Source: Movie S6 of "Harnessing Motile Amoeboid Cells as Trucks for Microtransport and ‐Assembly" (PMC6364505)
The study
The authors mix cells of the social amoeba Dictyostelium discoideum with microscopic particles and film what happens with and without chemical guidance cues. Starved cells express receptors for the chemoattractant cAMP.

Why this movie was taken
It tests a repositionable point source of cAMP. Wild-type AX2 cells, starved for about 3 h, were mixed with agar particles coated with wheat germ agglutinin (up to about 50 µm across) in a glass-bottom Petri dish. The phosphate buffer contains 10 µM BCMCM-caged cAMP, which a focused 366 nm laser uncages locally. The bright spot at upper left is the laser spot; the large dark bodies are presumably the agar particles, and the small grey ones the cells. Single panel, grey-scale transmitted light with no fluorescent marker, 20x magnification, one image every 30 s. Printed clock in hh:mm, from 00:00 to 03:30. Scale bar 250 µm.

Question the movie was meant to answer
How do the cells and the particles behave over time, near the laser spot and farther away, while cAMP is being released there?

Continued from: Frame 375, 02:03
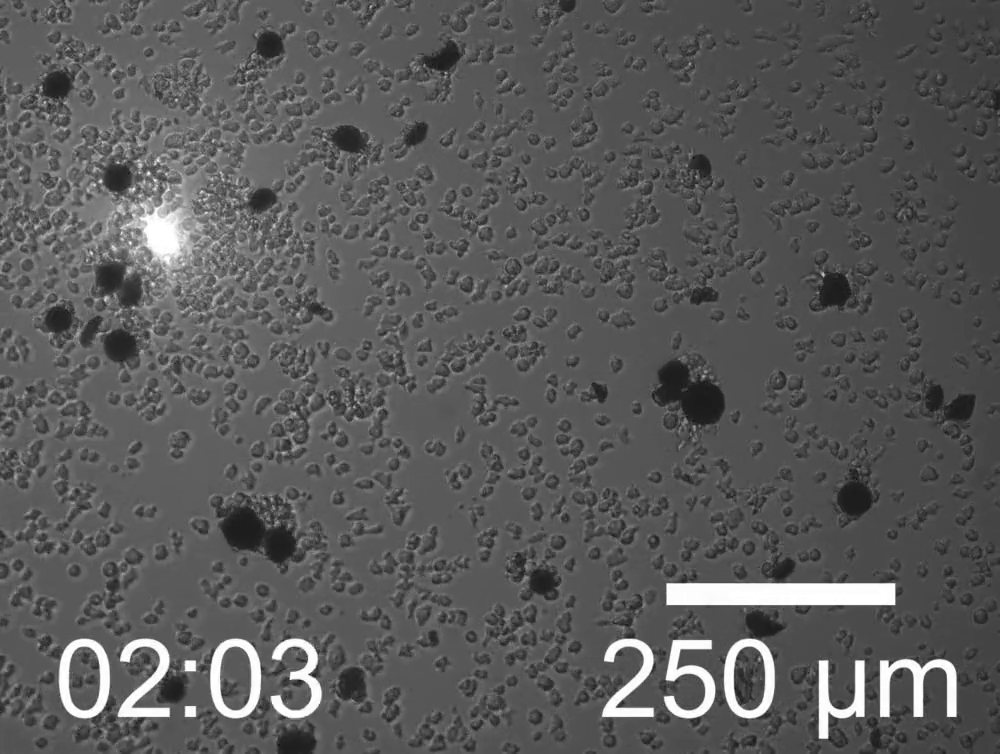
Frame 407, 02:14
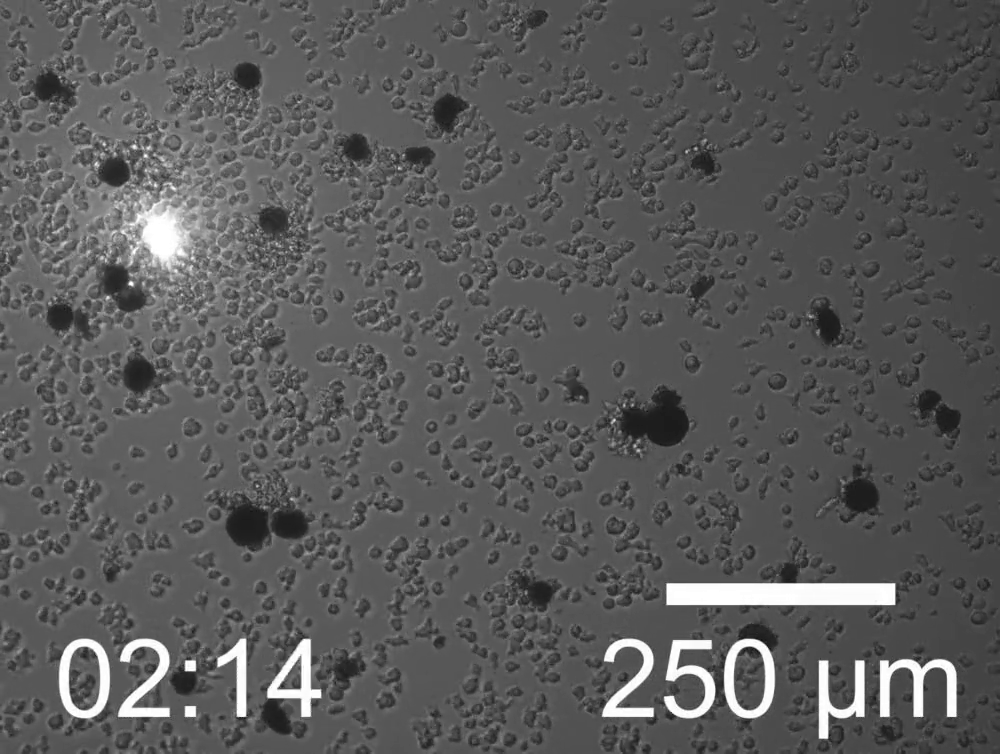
The cells' guided hauling has largely stalled beside the cAMP source but continues farther out. The loads within about 120 µm of it nearly hold their distance; the one at its right only swings sideways beside a dense cell clump. One below slips about 25 µm outward, mostly between 02:07 and 02:09, as cells gather on its outward rim. Cells crowding on all sides may pull against each other, and near-saturated receptors would read the gradient poorly, though neither is tested here.

Farther off, the particle above the source gains about 40 µm, mostly after 02:09. The large right-hand cluster rearranges and moves about 30 µm inward with cells packed on its source-facing side. Two lone particles, at the top and bottom edges, gain about 30–35 µm from different directions, arguing against drift. Others mainly slide sideways or barely move, so guidance remains partial.

At lower left, the partner pivots around the larger particle and gains about 15 µm, but the pair barely advances despite its dense cell clump. No streams are visible.

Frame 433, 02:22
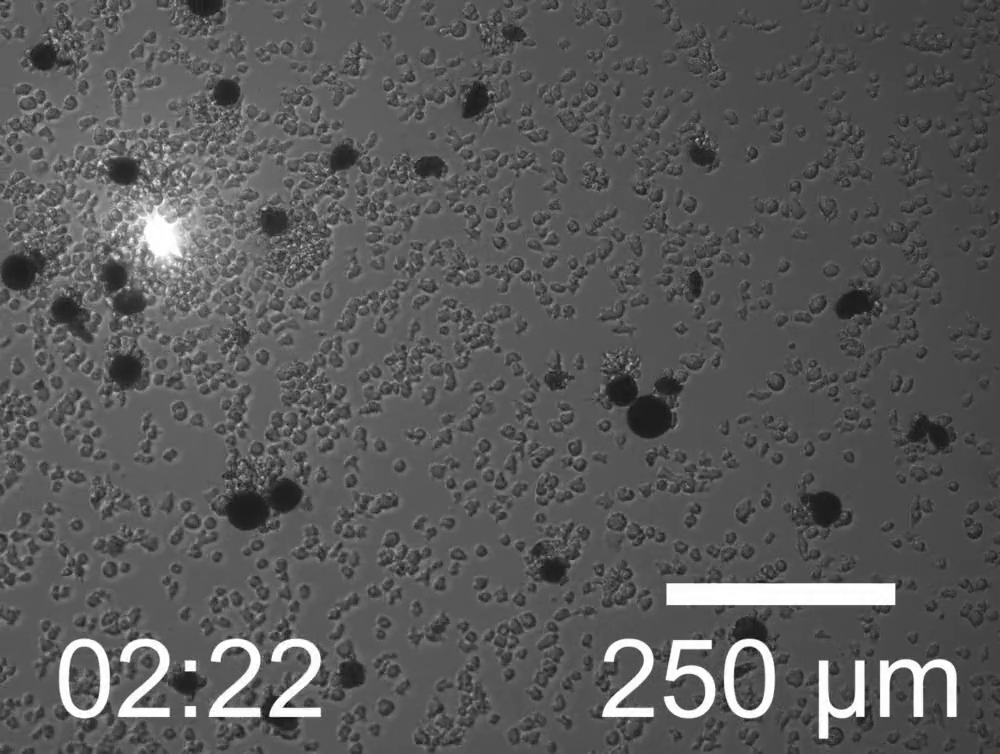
The cells renew hauling from lower left, while loads near the cAMP source remain mostly held. At lower left, the clump spanning both particles barely moves them until about 02:20. It then draws the larger about 15 µm and its partner about 30 µm inward, while extending farther toward the source. Its cells have probably brought their traction into better alignment without breaking the contact between the loads. Loose cell groups ahead of it still do not form a stream.

Farther away, a large right-hand load advances about 35 µm fairly steadily, with cells on its source-facing side. The nearby three-particle cluster compacts by 02:17, then opens by 02:21; its largest member gains about 20 µm, so rearrangement and net transport occur together.

Two loads above the source approach by 15–25 µm, but three others, two above it and one at far right, recede about 30 µm. At far right, the outward burst comes after 02:21, with cells on the outward rim, so local traction still outweighs guidance there.

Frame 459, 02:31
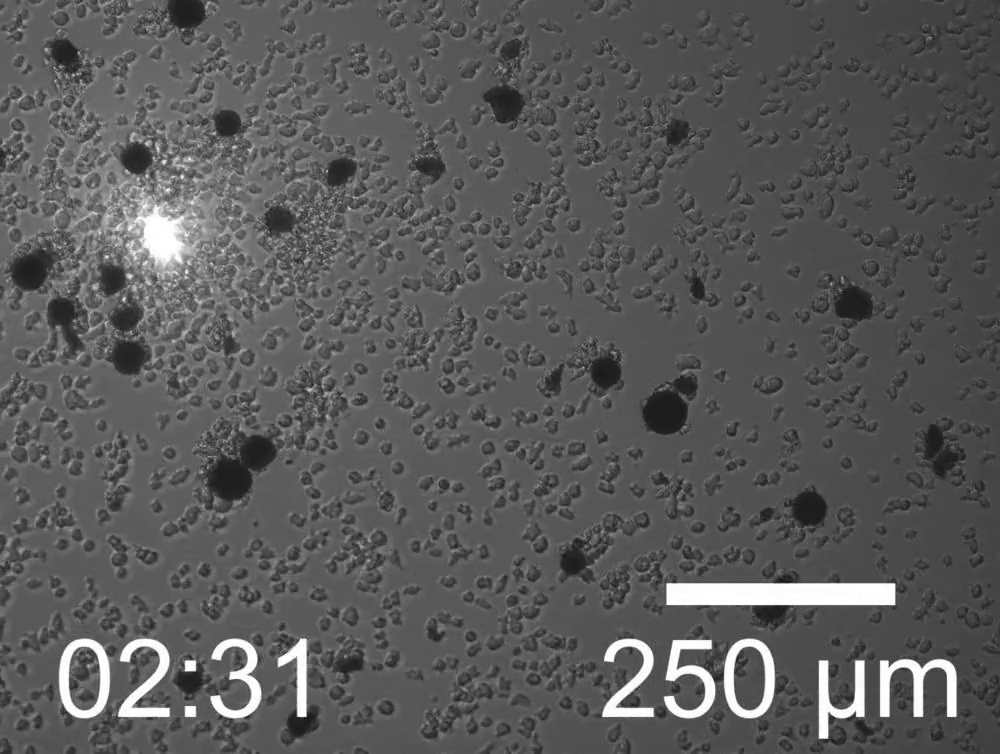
The cells at lower left now turn their clump into the strongest haul of this stretch, supporting the earlier idea that their traction was coming into line. Packed on the pair's source-facing side, they draw the larger particle about 35 µm and its partner about 55 µm inward (roughly 6 µm/min for the partner), fairly steadily and without breaking the contact. A second cell clump ahead stays separate, so it is not part of a stream.

At right, opposing traction probably pulls the three-particle cluster apart: after about 02:28 one member goes inward, net about 25 µm, while the largest and its small companion recede 10–20 µm. One load above the source gains about 30 µm, mostly after 02:28, yet another farther along slides about 25 µm outward, mainly between 02:24 and 02:28.

Beside the source, loads only reshuffle by up to 15 µm either way despite dense cells, so the stall there largely persists. Relay remains unproven.

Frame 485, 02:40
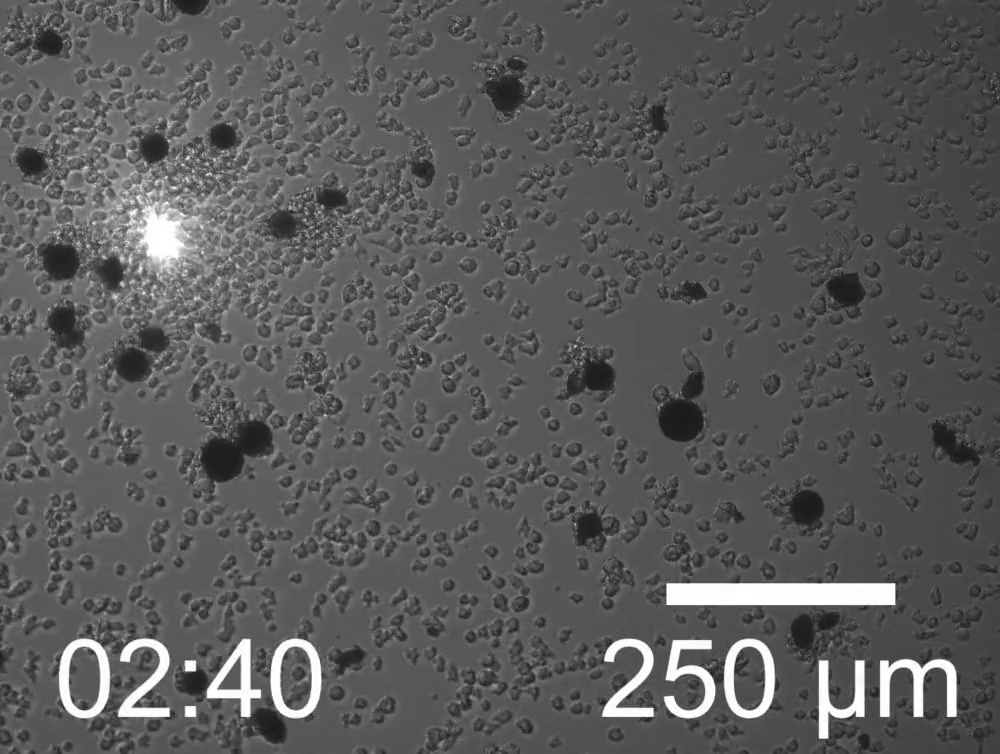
The cells restart hauling to the left of the cAMP source, while the lower-left haul loses pace. The large load there is drawn about 30 µm inward, mostly by 02:36, then stops beside its neighbour. On the upper-left flank, a separate particle comes in from the edge and advances at least 30 µm, reaching about 7 µm/min after 02:36. The earlier near-source stall was therefore not general; crowding by cells and cargo probably limits the final approach.

At lower left the joined pair gains only about 20 µm, mainly between 02:34 and 02:38, though cells still pack its source-facing side. Having the clump in place evidently does not guarantee speed; cells now also trail from its rear and may oppose it.

Below the source, the smaller load pivots around its larger neighbour and ends about 15 µm farther out. At right, a small load rejoins its companion while the largest recedes about 20 µm. A lower-right load moves some 40 µm outward. Guidance remains partial, and no streams are visible.

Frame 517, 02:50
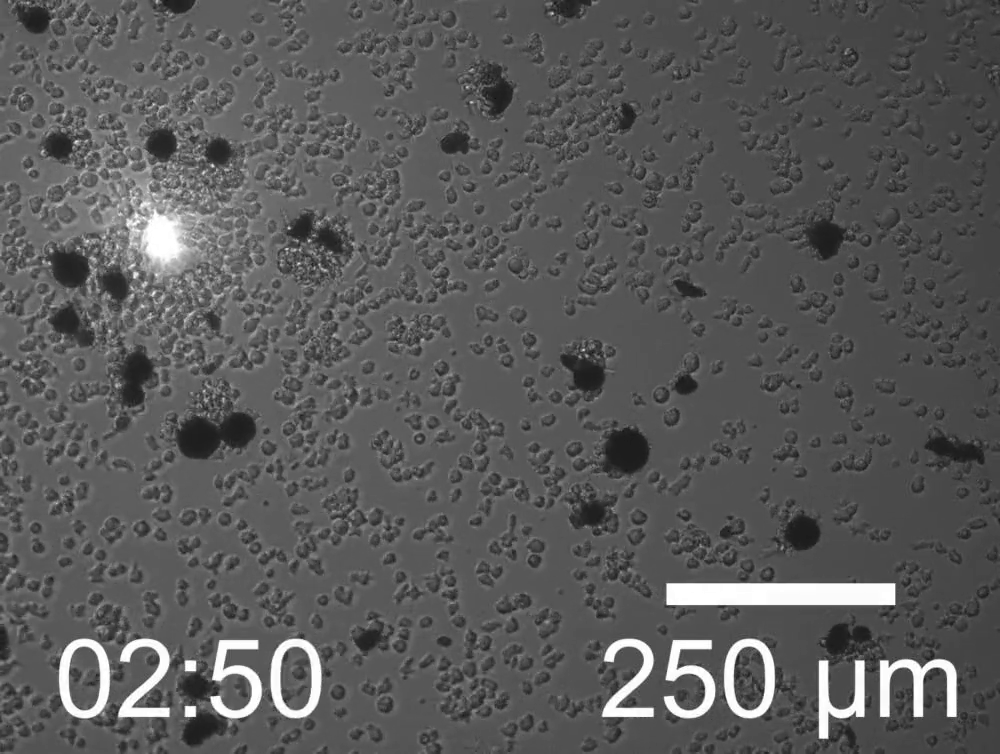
The cells bring the lower-left pair and the largest right-hand load closer to the cAMP source, while mostly rearranging cargo beside it. At lower left, the larger particle gains about 30 µm and its partner about 15 µm, first sideways, then inward. The clump stays on the source-facing side, while few cells still trail behind, so rear opposition has probably weakened.

Just below the source, the smaller load swings around the larger from its source-facing to its outward side in about eight minutes, barely shifting it; the adhesive contact probably acts as a pivot. Right of the source, one load swings about 45 µm by about 02:45, then its neighbour is drawn some 20 µm outward toward it. A dense cell clump fills the space between them, another sign that local adhesion can outweigh guidance.

Farther right, the largest load leaves its small companion and gains about 43 µm in two bursts. Two others gain 25–30 µm, yet three recede 30–40 µm. Guidance remains partial, without streams.

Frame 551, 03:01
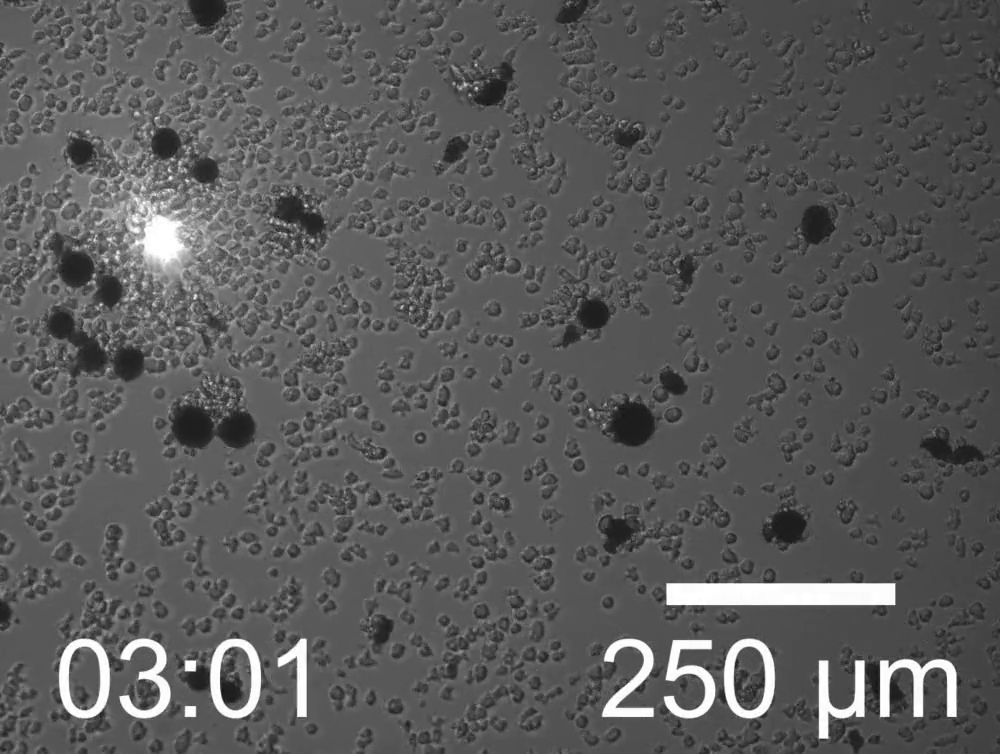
The amoebae pull in loads from above and right of the cAMP source, while those below it mostly trade partners. Two particles on the upper flanks gain about 20–25 µm from opposite sides, and the two-particle load to the right comes some 10–20 µm closer, mostly after 02:55. The cargo now partly encircles a densely cell-filled centre, which supports crowding as a limit on the final approach.

Below the source, the swinging smaller load continues around its larger neighbour, breaks contact after about 02:55 and joins the loads to its left, gaining about 20 µm. That adhesive pivot was therefore reversible. In the lower-left pair, the larger particle advances about 15 µm while its partner barely moves, despite their shared clump.

Farther right, one load moves nearly 70 µm, fastest around 02:54–02:58, but gains only about 10 µm sourceward. Another recedes about 30 µm, and the lower-right pair moves strongly outward. Vigorous traction without consistent direction shows guidance there remains partial; no streams are visible.

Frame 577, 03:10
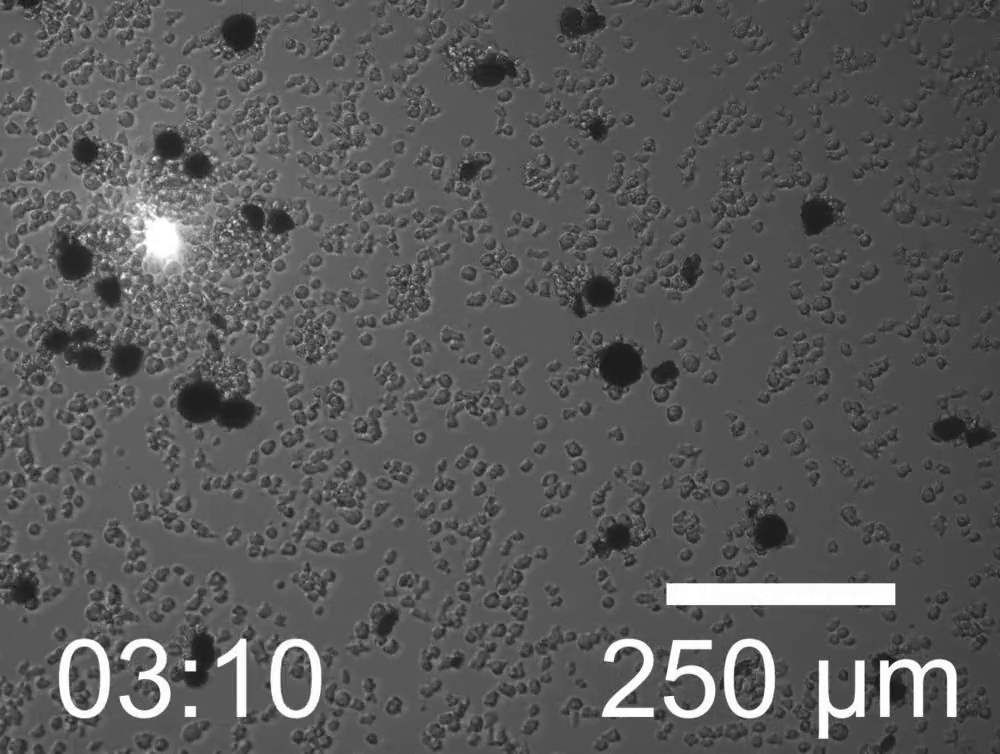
The cells bring two double loads toward the cAMP source, completing much of the cargo ring around it. The pair to its right makes the clearest gain, about 35–45 µm, mostly after 03:03, with dense cells on its inner side. It halts at no obvious barrier yet, but it is now about as far out as the neighbouring loads, which barely move; crowding still probably limits their final approach. At lower left, the larger particle gains about 25 µm and its partner nearly 20 µm, faster before 03:05. Their clump narrows toward the cell-rich centre, but this local bridge is not a stream.

Farther right, the largest load travels some 65 µm, reaching about 11 µm/min after 03:05, yet gains only half that sourceward. It brushes past its small companion and separates again, so contact need not produce lasting adhesion. One upper load gains about 30 µm while others slip outward or slide sideways. Guidance there remains partial, and relay unproven.

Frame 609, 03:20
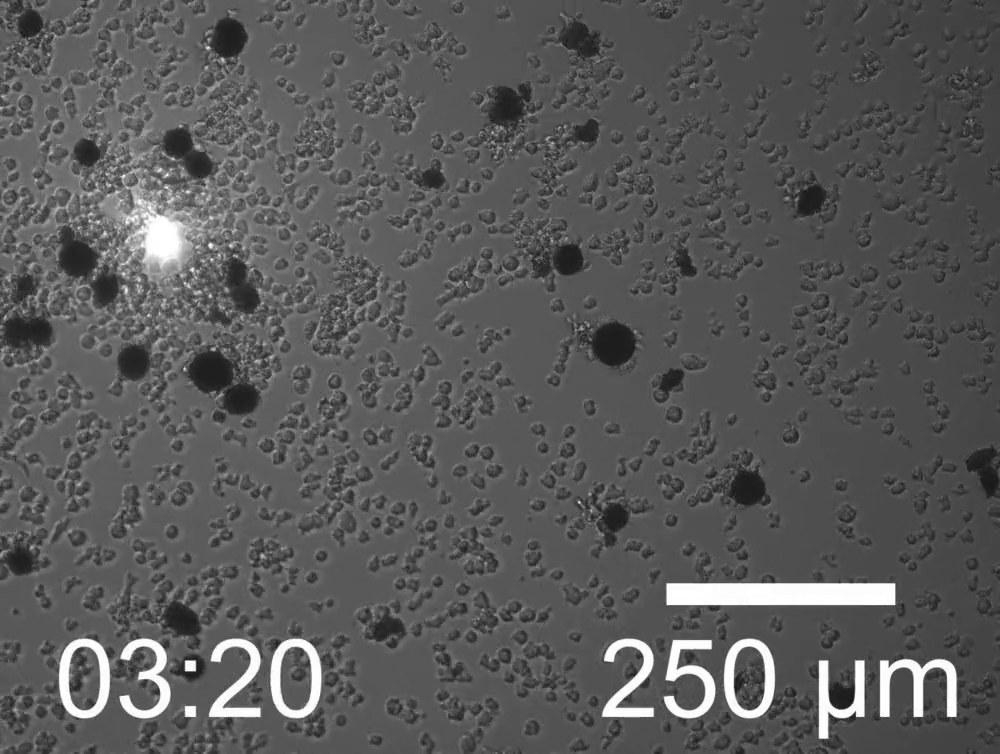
Cells still draw in outlying loads from several directions, while those around the cAMP source mostly hold their radius. One particle at upper centre gains about 40 µm, mostly by 03:14; a middle-right load gains a similar amount, fastest at 03:17–03:19, with cells on its source-facing side. Others from the upper-left and bottom margins gain 20–35 µm, favouring guidance over drift.

Nearer in, the double load right of the source swings 60–90 µm around its periphery but approaches only 15–20 µm. Its cells remain motile, so crowding or opposing pulls probably limit the radial approach. The cluster below left contracts by 03:14, then slides outward about 20 µm, leaving its former neighbour behind. In the lower-left pair, the larger particle gains nearly 30 µm and its partner about 12 µm, still touching, with their clump on the source-facing flank.

At right, the largest load advances until 03:15 then slips back, and the far-right pair recedes. Without streams, relay remains unproven.

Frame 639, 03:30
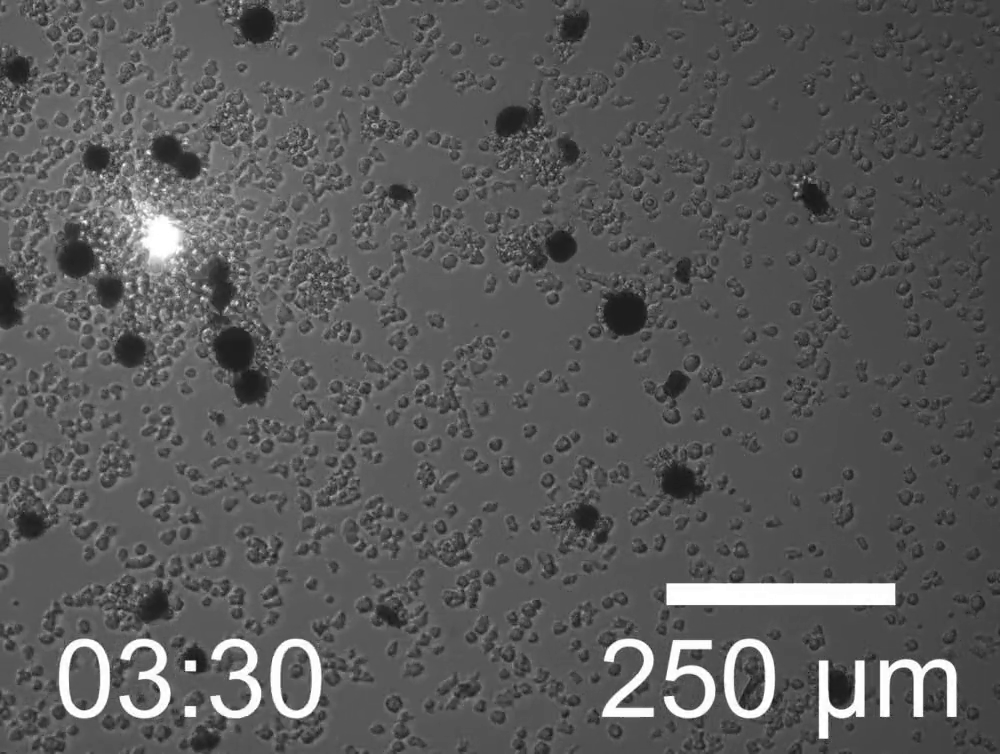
By the end, the cells have tightened the cargo ring around the cAMP source while still delivering loads from far off. Around the ring, loads above, right and below the source come 5–20 µm closer, so crowding slows the final approach without blocking it. The long-joined pair below swings about 35 µm sideways with its clump alongside but gains only some 10 µm.

The fastest haul is at lower right: cells draw one particle about 70 µm inward, mostly within 03:24–03:28 at about 15 µm/min, brisk enough to suggest briefly well-aligned traction. Particles at lower left, upper left and upper centre gain 30–40 µm from different directions, supporting chemotaxis over drift.

Control still varies: the largest right-hand load slips outward until 03:26, then swings back for little net change, and one above the source recedes about 25 µm. Over the movie, cAMP biases cell-driven transport rather than dictating it; without streams, relay remains unproven.

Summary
Starved Dictyostelium amoebae grip the lectin-coated particles and haul them with the forces they crawl with, while cAMP released by the laser biases where the cells pull. From other work, cAR1 signalling directs actin-driven protrusion up the gradient. At 00:00 the cells are dispersed and no particle lies within about 150 µm of the source. Within the first 14 minutes nearby cells already crawl inward at roughly 1 µm/min, but particles still move in bursts, as expected from competing traction. Three loads are inside that radius by 01:04, and six or seven by 02:03, after converging hauls from opposite sides around 01:45–01:55. By 02:40 a ring of cargo surrounds a densely cell-filled centre, and at 03:30 it holds about nine or ten. Throughout, loads slip back, pivot, join and separate. Most loads net only 1–3 µm/min over ten minutes; the clearer hauls run at 3–7 µm/min, with brief peaks of about 15–25. Cells increasingly form granular clumps, but head-to-tail streams never appear, so cAMP relay remains unproven.

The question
The movie largely answers it. Near the laser spot, cells accumulate and loads gather: compare 00:00, 01:04, 02:03 and 03:30. Averaged over the movie, loads move toward the laser position more than toward other places tested in the field, which argues against drift, as do approaches from different sides (01:55, 03:20, 03:30). The inward bias is about 0.9 µm/min at 120–450 µm, roughly doubling after about 01:10, though final approaches usually stall about 70–100 µm out. It falls to about 0.5 µm/min at 450–650 µm and cannot be told from zero beyond that, despite persistent single hauls (01:17), because distant loads also go sideways or outward (02:50, 03:01). In the paper's cell-free film, beads barely move for 90 minutes, which supports cells as the engine. There is still no unlit, cage-free or receptor-deficient control, so cAMP is the likely cause but not proven. The laser spot stays in place, so repositioning is not tested here.

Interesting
First, loads stall in a ring around the source. Crowding, opposing pulls or receptor saturation, which in general hides spatial differences (PMC7066204), could each stop them. The stall is clear, its cause uncertain. Varying cell density and laser dose, with a cAMP reporter and a PI3K-activity or Ras-activity sensor, could separate these.

Second, cells bridge particles. The lower-left pair joins near 01:32 and still touches at 03:30, pivoting and travelling with a shared clump. Cell–cell adhesion may therefore couple loads and set their direction. I am confident of the coupling, less so of the mechanism. Adhesion mutants, weaker lectin coating and traction-force imaging would test it.

Third, cells clump without streaming, although they have starved for about 6.5 h by the end. In a longer film from the same paper, also with caged cAMP and a laser, cells clump first and stream only about seven hours in, so this movie may simply end too early; caged cAMP alone does not prevent streams. The absence of streams is fairly certain within this field, the reason probable rather than shown. A longer recording, an ACA-null strain, which should lack relay and streams (PMC5445419), and cAMP-wave imaging would help.

